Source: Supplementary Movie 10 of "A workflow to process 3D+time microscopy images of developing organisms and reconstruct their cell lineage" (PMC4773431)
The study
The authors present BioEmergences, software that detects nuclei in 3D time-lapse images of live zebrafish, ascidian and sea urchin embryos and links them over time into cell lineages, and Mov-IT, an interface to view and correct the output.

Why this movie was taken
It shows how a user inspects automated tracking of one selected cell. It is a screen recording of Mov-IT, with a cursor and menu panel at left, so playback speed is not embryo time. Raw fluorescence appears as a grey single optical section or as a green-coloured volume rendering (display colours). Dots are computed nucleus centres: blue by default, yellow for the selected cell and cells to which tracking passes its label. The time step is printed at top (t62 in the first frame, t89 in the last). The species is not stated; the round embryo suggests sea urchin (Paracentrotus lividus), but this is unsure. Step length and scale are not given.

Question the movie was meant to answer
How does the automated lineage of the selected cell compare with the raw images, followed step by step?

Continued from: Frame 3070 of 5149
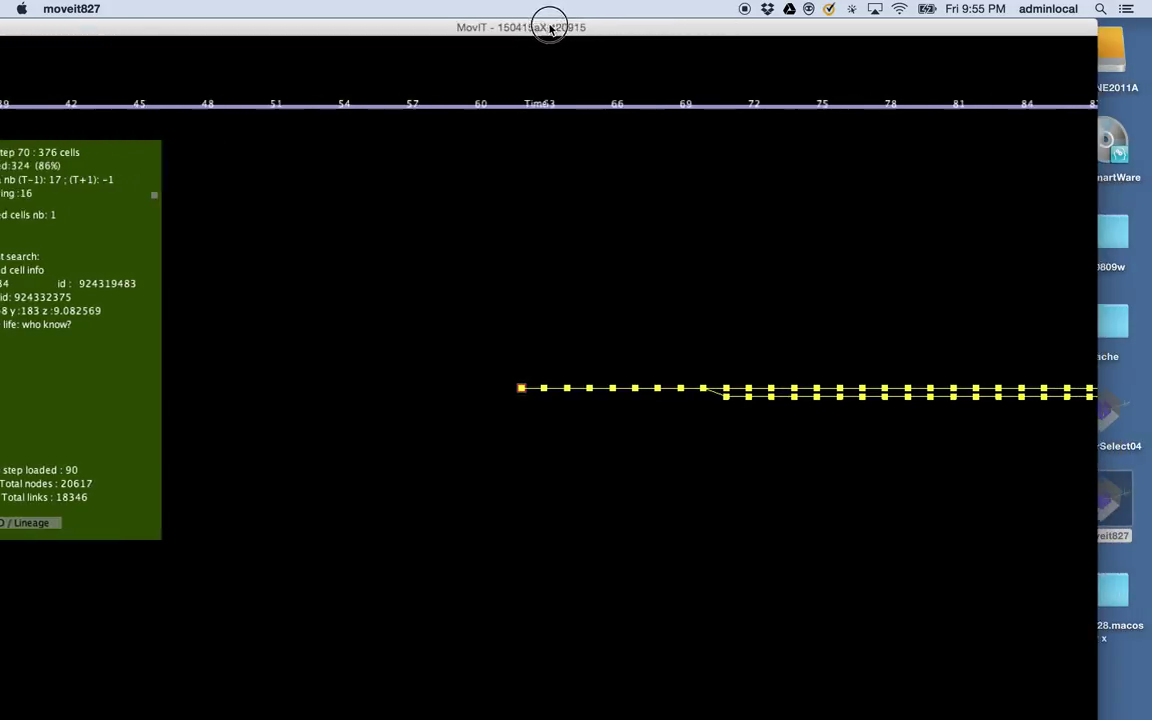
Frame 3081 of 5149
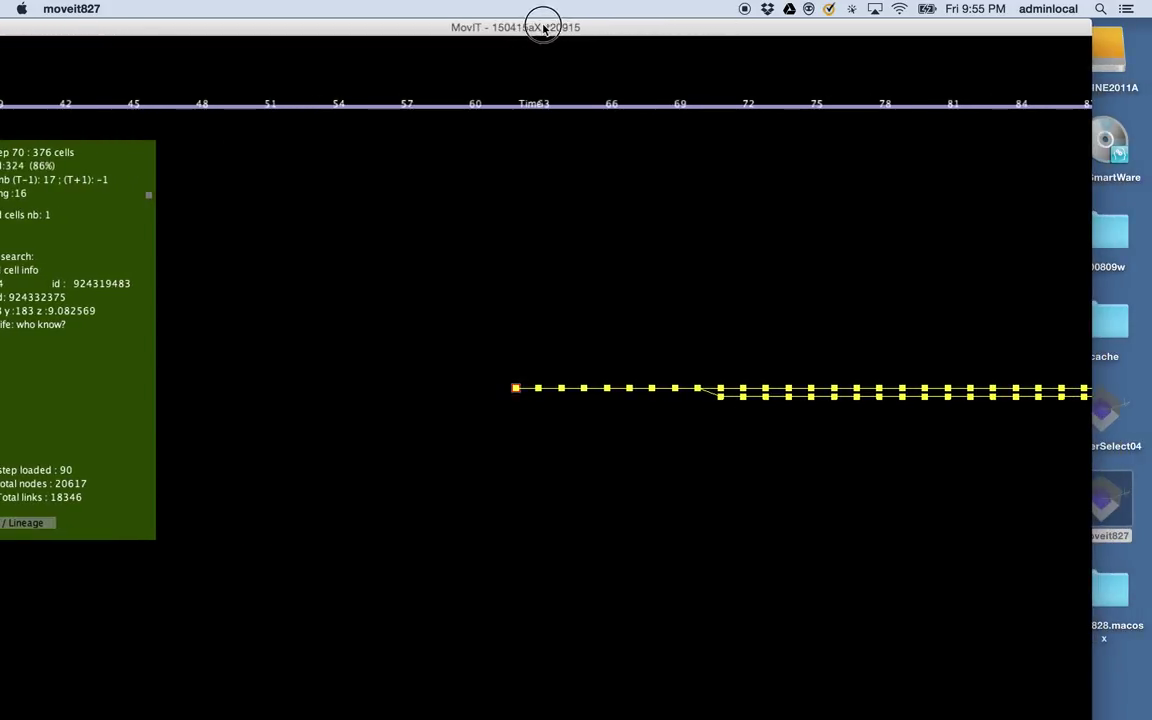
The founder's family shows no new biology here: the census stays at t70, and the whole tree shifts with the window as the user drags it. The lineage still reads as one mother dividing between t70 and t71 into two daughters, each detected at every step to about t87 without a recorded division.

The two branches run at a constant spacing, but that spacing is only how the tree is drawn. It does not show whether the sisters stay neighbours in the epithelium or are pushed apart as nearby cells divide. Nor does it show whether their chromatin decondensed into round interphase nuclei after anaphase. Both questions, and whether a later mitosis was missed, still need the raw nuclei after t71.

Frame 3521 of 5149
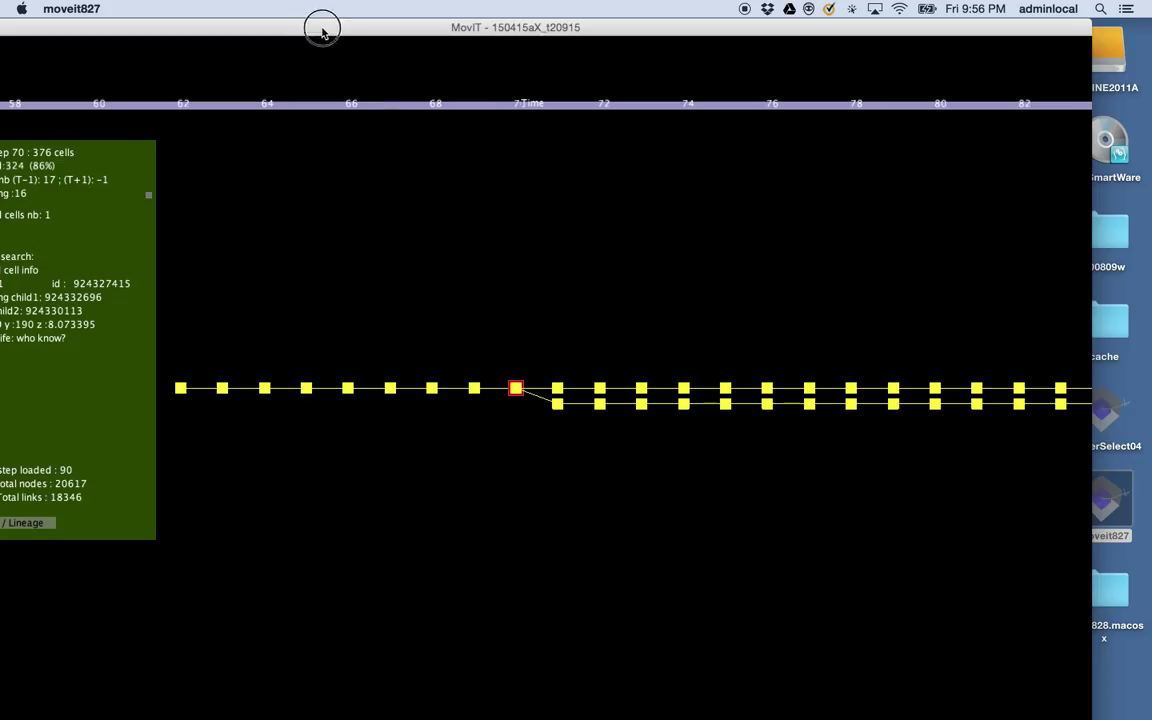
The founder's division is now recorded at the single nucleus that performed it: the t70 node, which the raw images showed in metaphase, lists two children, whereas the t62 node selected before showed only one link forward. That pattern fits one interphase nucleus carried from step to step until its sister chromatids part between t70 and t71. The two sets of coordinates also differ little (y 183 to 190, and z about 9.1 to 8.1 in this view's own unit), which hints that the founder kept roughly its place in the embryo as it entered mitosis.

The whole tree was briefly in view, and both daughter lines reach t89 without a fork, which is 18 steps from t71. Each daughter's recorded cycle therefore outlasts the data, but its real length still depends on no second mitosis having been missed. The embryo itself was not shown.

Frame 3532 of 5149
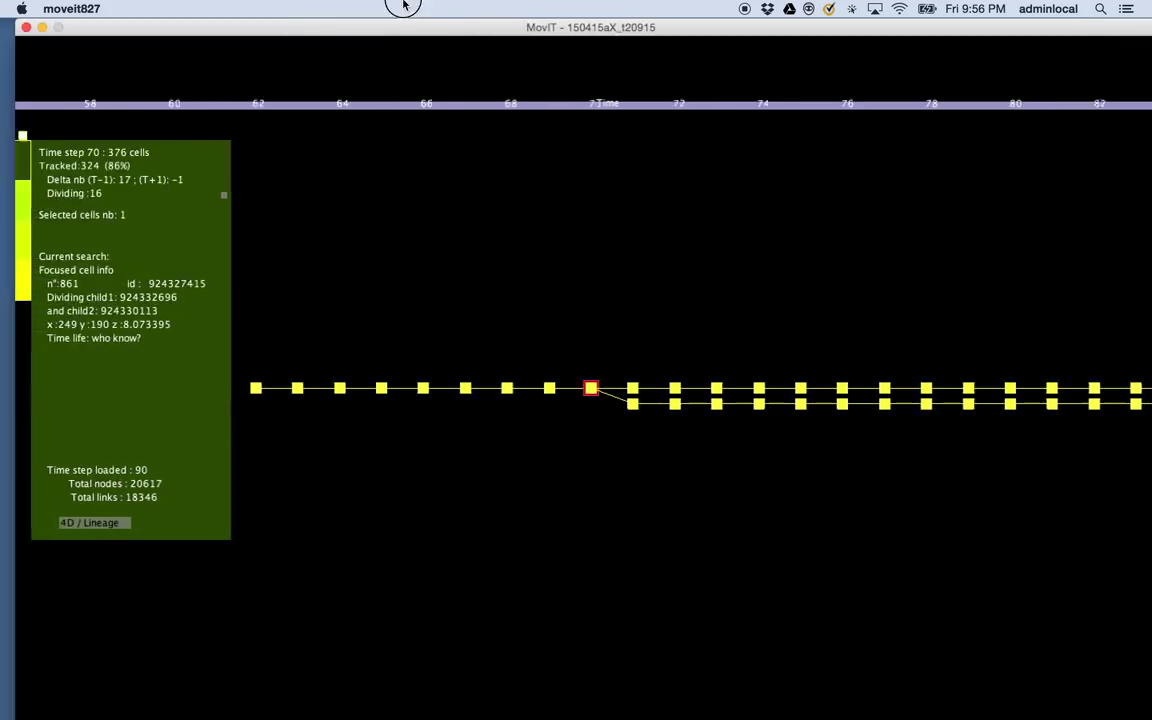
The founder's family shows no new biology here. The user drags the window, the census stays at t70, and the tree still shows one mother dividing into two daughters at t71, with neither branch forking in the part now in view.

The census for t70 is now fully readable and helps judge cleavage across the embryo. Detected cells differ by 17 from the previous step and by only −1 at the next, although 16 cells are recorded as dividing at t70. Sixteen real divisions should add about 16 nuclei if no others disappear, so this mismatch again points to missed or false detections and broken links, not to cleavage stopping or widespread death. Asynchronous division could make the count rise unevenly, but not cancel those births.

The founder's full position is now readable (x 249, y 190, z 8.1), but a single step reveals no movement.

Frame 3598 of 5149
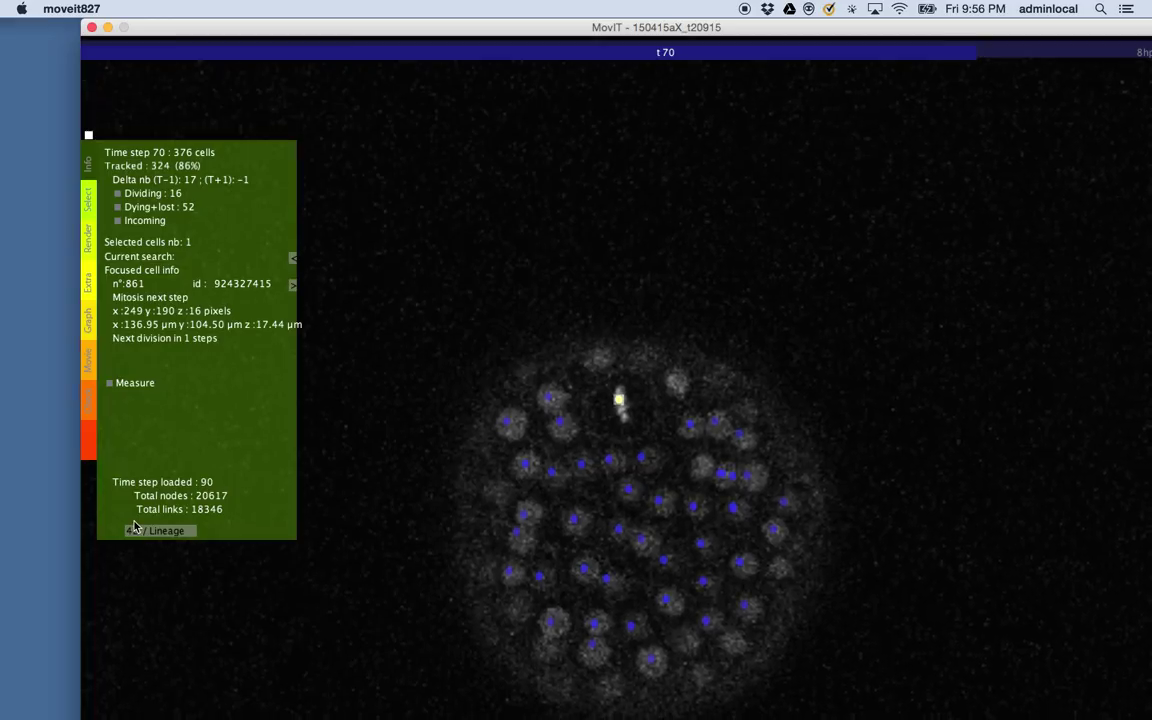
The founder is still the same metaphase cell at t70: the raw image returns with its label on one compact chromatin bar, while most other nuclei in this section are round and diffuse. The record now reads "Mitosis next step", but biologically the founder is already in mitosis. The software dates division by the appearance of two nuclei, so it marks sister separation, not the earlier condensation and alignment already visible here.

The panel gives positions in micrometres, as it did for the same cell at t62. Between the two steps the detected centre shifts by about 0.6 µm in x, 3.9 µm in y and 2.2 µm in depth, less than one interphase nucleus, about 6 µm wide. Much of the in-plane part is shared by the surrounding nuclei, so it is largely whole-embryo drift, and the dot sits off-centre on the chromatin anyway. The founder therefore entered mitosis roughly in place. A clipped clock, newly in view, reads "8hp", probably 8 hours post-fertilization. Whether both daughters carry the label at t71 remains to be shown in the raw images.

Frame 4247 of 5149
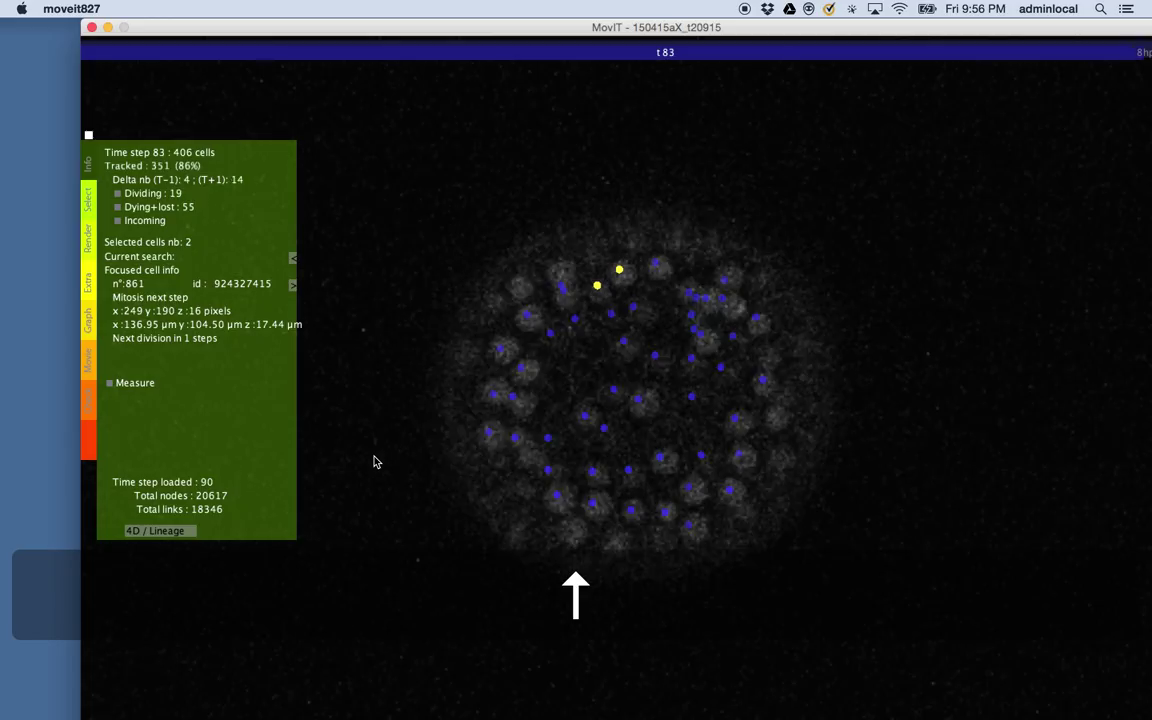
The founder completes division, and both daughters re-enter interphase. Both chromosome sets carry its label at t71 and the selected count is 2, the raw-image support the repair lacked. They move from about 8 µm apart at t71 to 11 µm at t72, still compact, as in late anaphase or telophase. Chromatin remains bright at t73, but by t74–t76 both labels sit on round, diffuse nuclei. Chromatin therefore took about six steps to go from condensation at t68 to re-formed nuclei.

The sisters' in-plane spacing then falls to about 5 µm by t81 and 6 µm by t83, perhaps as their nuclei settle within their cells. They are probably still neighbours, though at slightly different depths: at t80 two focal levels show each round nucleus in turn, so the faintness under one label at t83 does not suggest mitosis.

Other cells divide out of step. Several near the founder are condensed at t72–t76. Across the embryo, one cell shows a plate at t74–t75 and two parted sets at t76, with a single computed centre between them, before each set gains its own at the next step. Nuclei look mostly round by t80–t83. Detected cells rise unevenly from 371 at t72 to 406 at t83, consistent with continued cleavage.

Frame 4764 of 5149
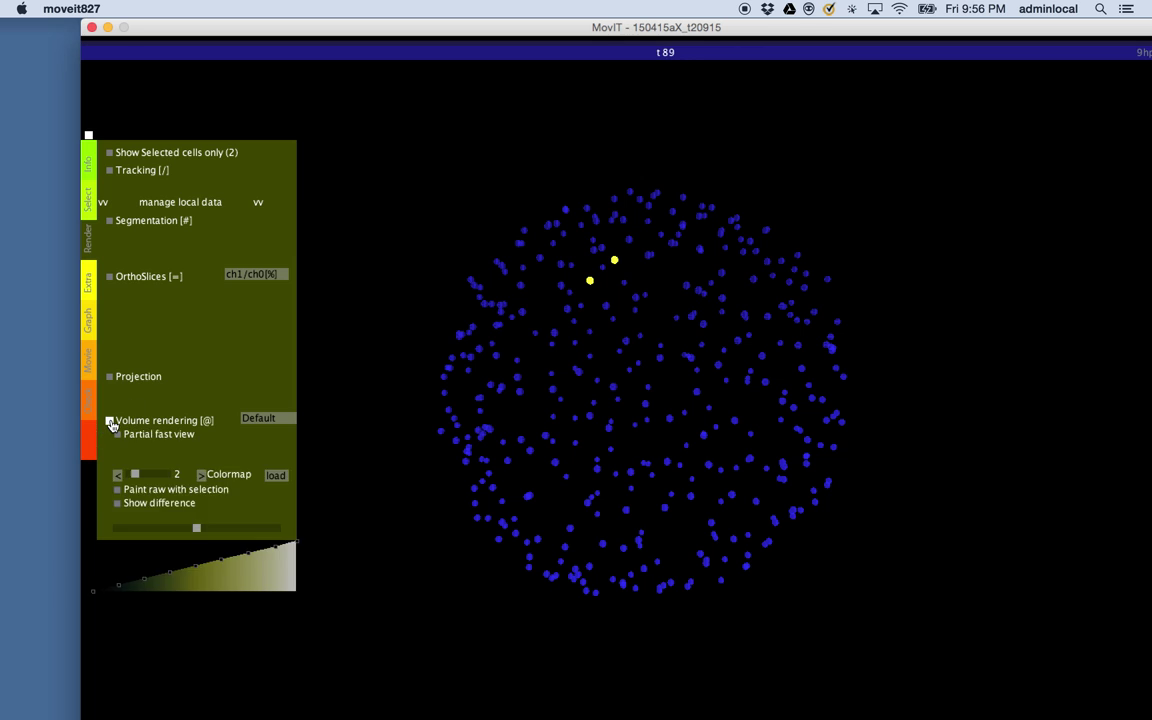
The founder's two daughters reach t89 as single interphase cells, with no further division recorded. As the user changes focus at t89, each label in turn lies on one round, diffuse nucleus, at different levels. One daughter's nucleus also stays round at every step from t83; the other is faint until refocused. Their labels remain 6–7 µm apart in the plane, so the sisters are probably still neighbours. Elsewhere cells still enter mitosis: condensed bodies appear across the embryo from about t85 and on another flank at t89, so division remains asynchronous.

At t89 all 371 cells are listed as "dying+lost" and none as dividing, simply because no later step exists to link to. This confirms that the category records missing links, not death. Detections had climbed to 427 at t88, so the drop of 56 in one step is probably a detection failure; it leaves 173 cells at t88 without a link. One condensed body carries several dots, probably a mitotic cell detected more than once.

The clipped clock reads "8hp" from t70 to t85 and "9hp" from t86, so a step lasts under 4 minutes. A companion movie, apparently of the same embryo, advances about 3.4 minutes per step, so the daughters have gone roughly an hour without dividing.

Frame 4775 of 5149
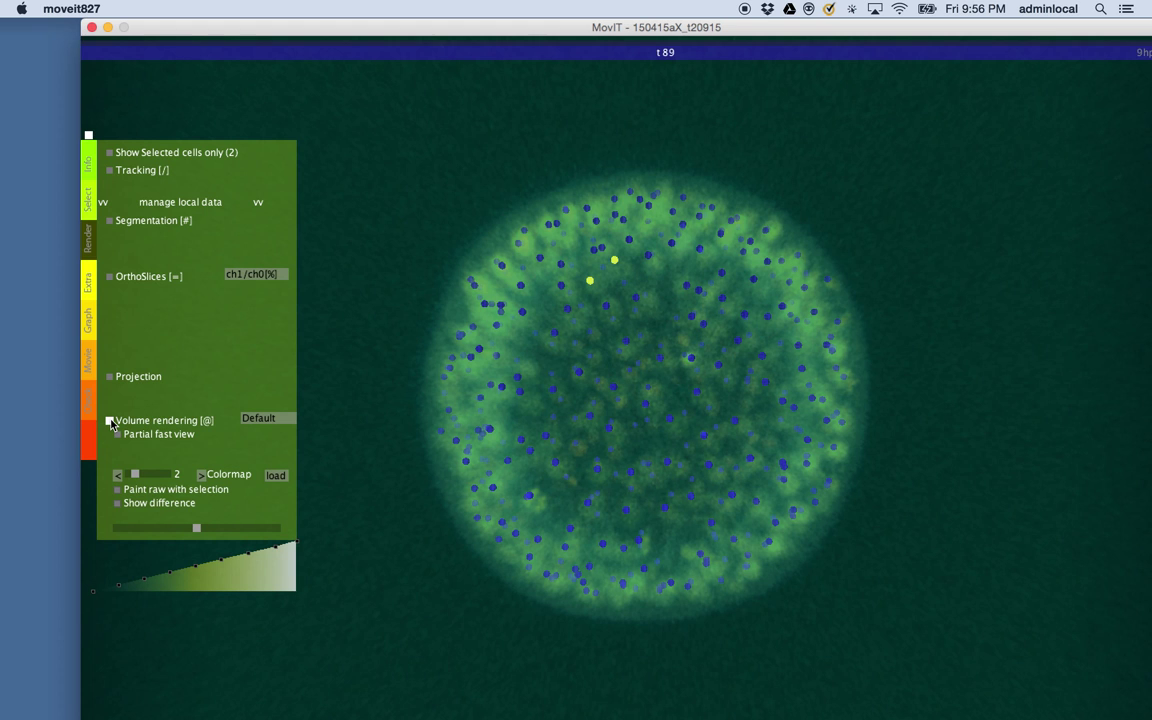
The embryo is still at t89; what returns is its tissue, as the user turns on the volume rendering around the same computed centres. The embryo is about 100 µm across, if the zoom is unchanged from the scaled sections. The fluorescence is strongest in a broad rim and weak in the middle, while centres are spread across the whole disc. That is what a single layer of cells around a fluid-filled blastocoel should give: near the edge, the line of sight runs lengthwise through the wall. It supports the blastula reading, although depth-dependent signal loss could also darken the middle.

In the rim, the signal forms radial streaks with darker gaps, probably neighbouring cells or their nuclei seen side-on and blurred in depth. Many centres look faint beneath the fluorescence, consistent with cells deeper in the embryo.

The founder's two daughters lie close together at the inner margin of the bright rim, so they are probably still neighbours in the layer. Their chromatin is not resolved here, so this view adds nothing to the round, interphase nuclei seen under both labels in the sections.

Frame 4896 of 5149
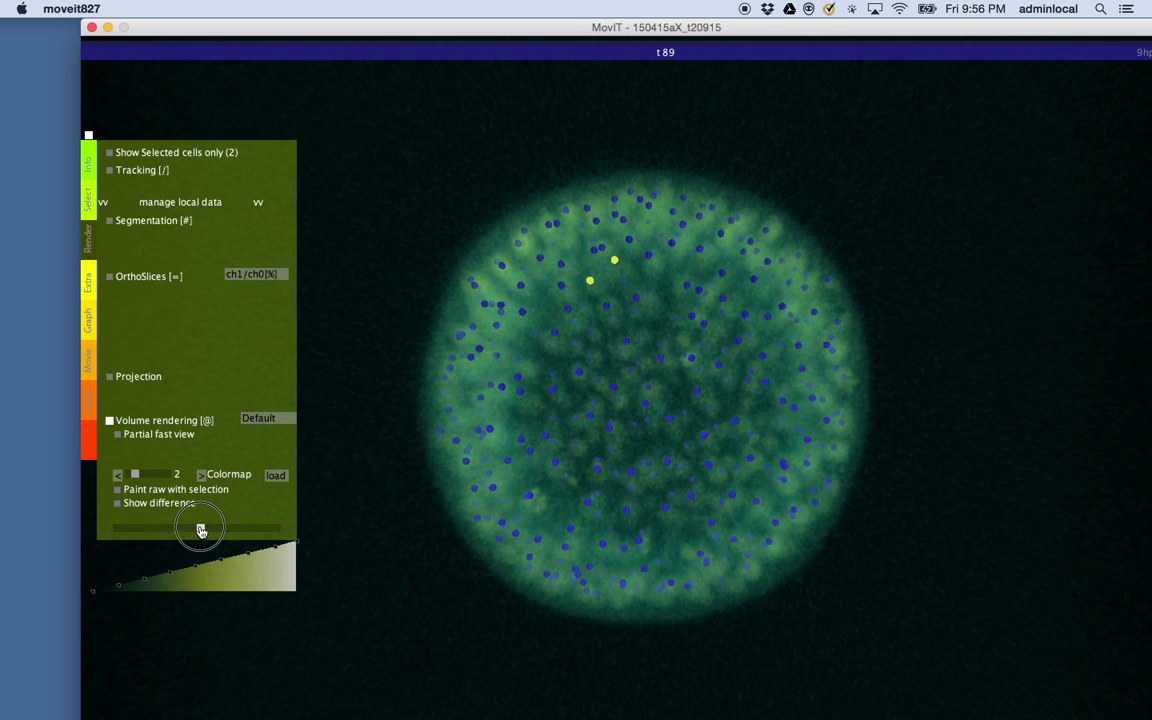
The embryo has not progressed: it stays at t89, every computed centre holds its place, and the selected count is still 2. The fluorescence brightens and then darkens only because the user drags a rendering slider, so this reports no change in chromatin or label expression.

With the background suppressed, the cell layer is easier to read. The weak middle holds many small, separate, diffuse spots, many with a computed centre on or beside them. They are probably nuclei of the wall seen face-on, which fits the single layer around a blastocoel inferred earlier; the thin wall there gives less signal along each line of sight than the rim. A smooth, dimmer margin extends beyond the outermost centres, probably outer cytoplasm or cell surface plus blur, since a nucleus centre lies inside its cell.

The founder's daughters remain close together. Their chromatin is not resolved in this view, so it neither adds to nor weakens the evidence that both are in interphase.

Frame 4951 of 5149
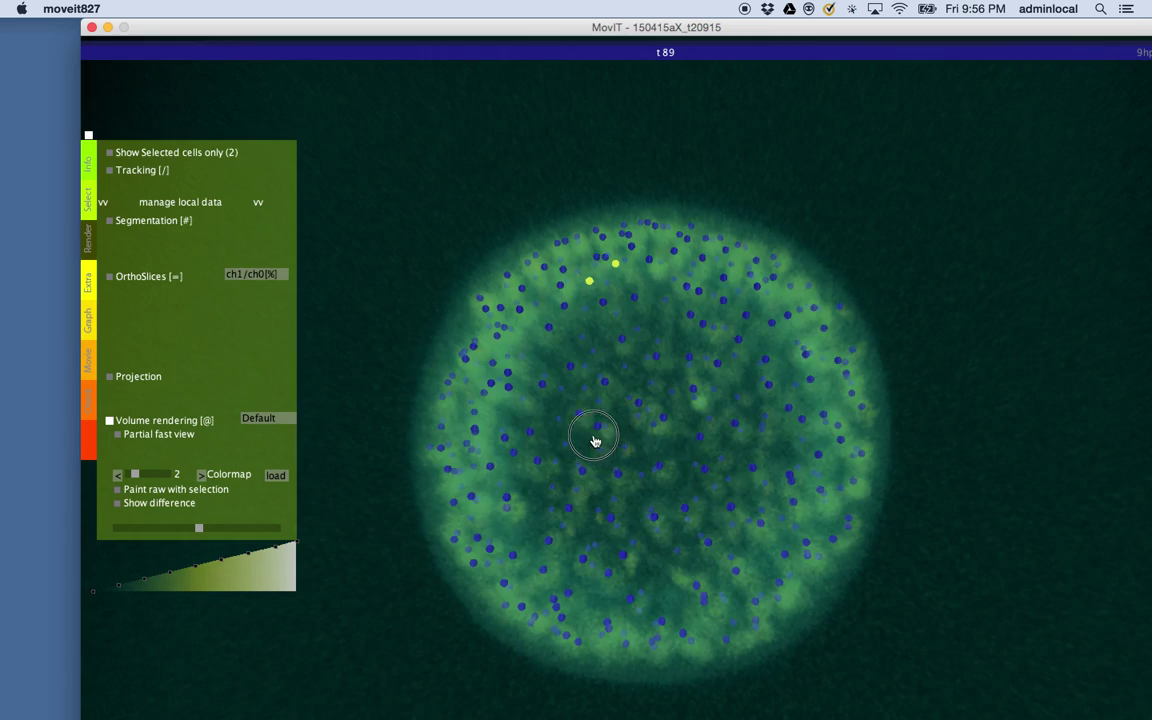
The embryo is still at t89 with 2 selected cells, so no cell has moved or divided. The user is tilting the rendered volume: computed centres shift by different amounts, as points at different depths should, and they crowd together near one edge as that part of the cell layer turns more edge-on. The embryo's outline is about 6% wider because of the changed view, not growth, and the lighter background follows the rendering slider.

The bright rim and weak middle persist through the tilt, which fits a roughly spherical cell layer around a blastocoel, though so small a turn cannot rule out signal loss with depth. The founder's two daughters lie near the pivot and hardly move, while the embryo's edge swings closer to them; their projected spacing stays almost the same. This suggests that they lie at similar, though not identical, depths, which strengthens the case that they remain neighbours in the wall rather than merely overlapping in projection. Their chromatin is not resolved in this view.

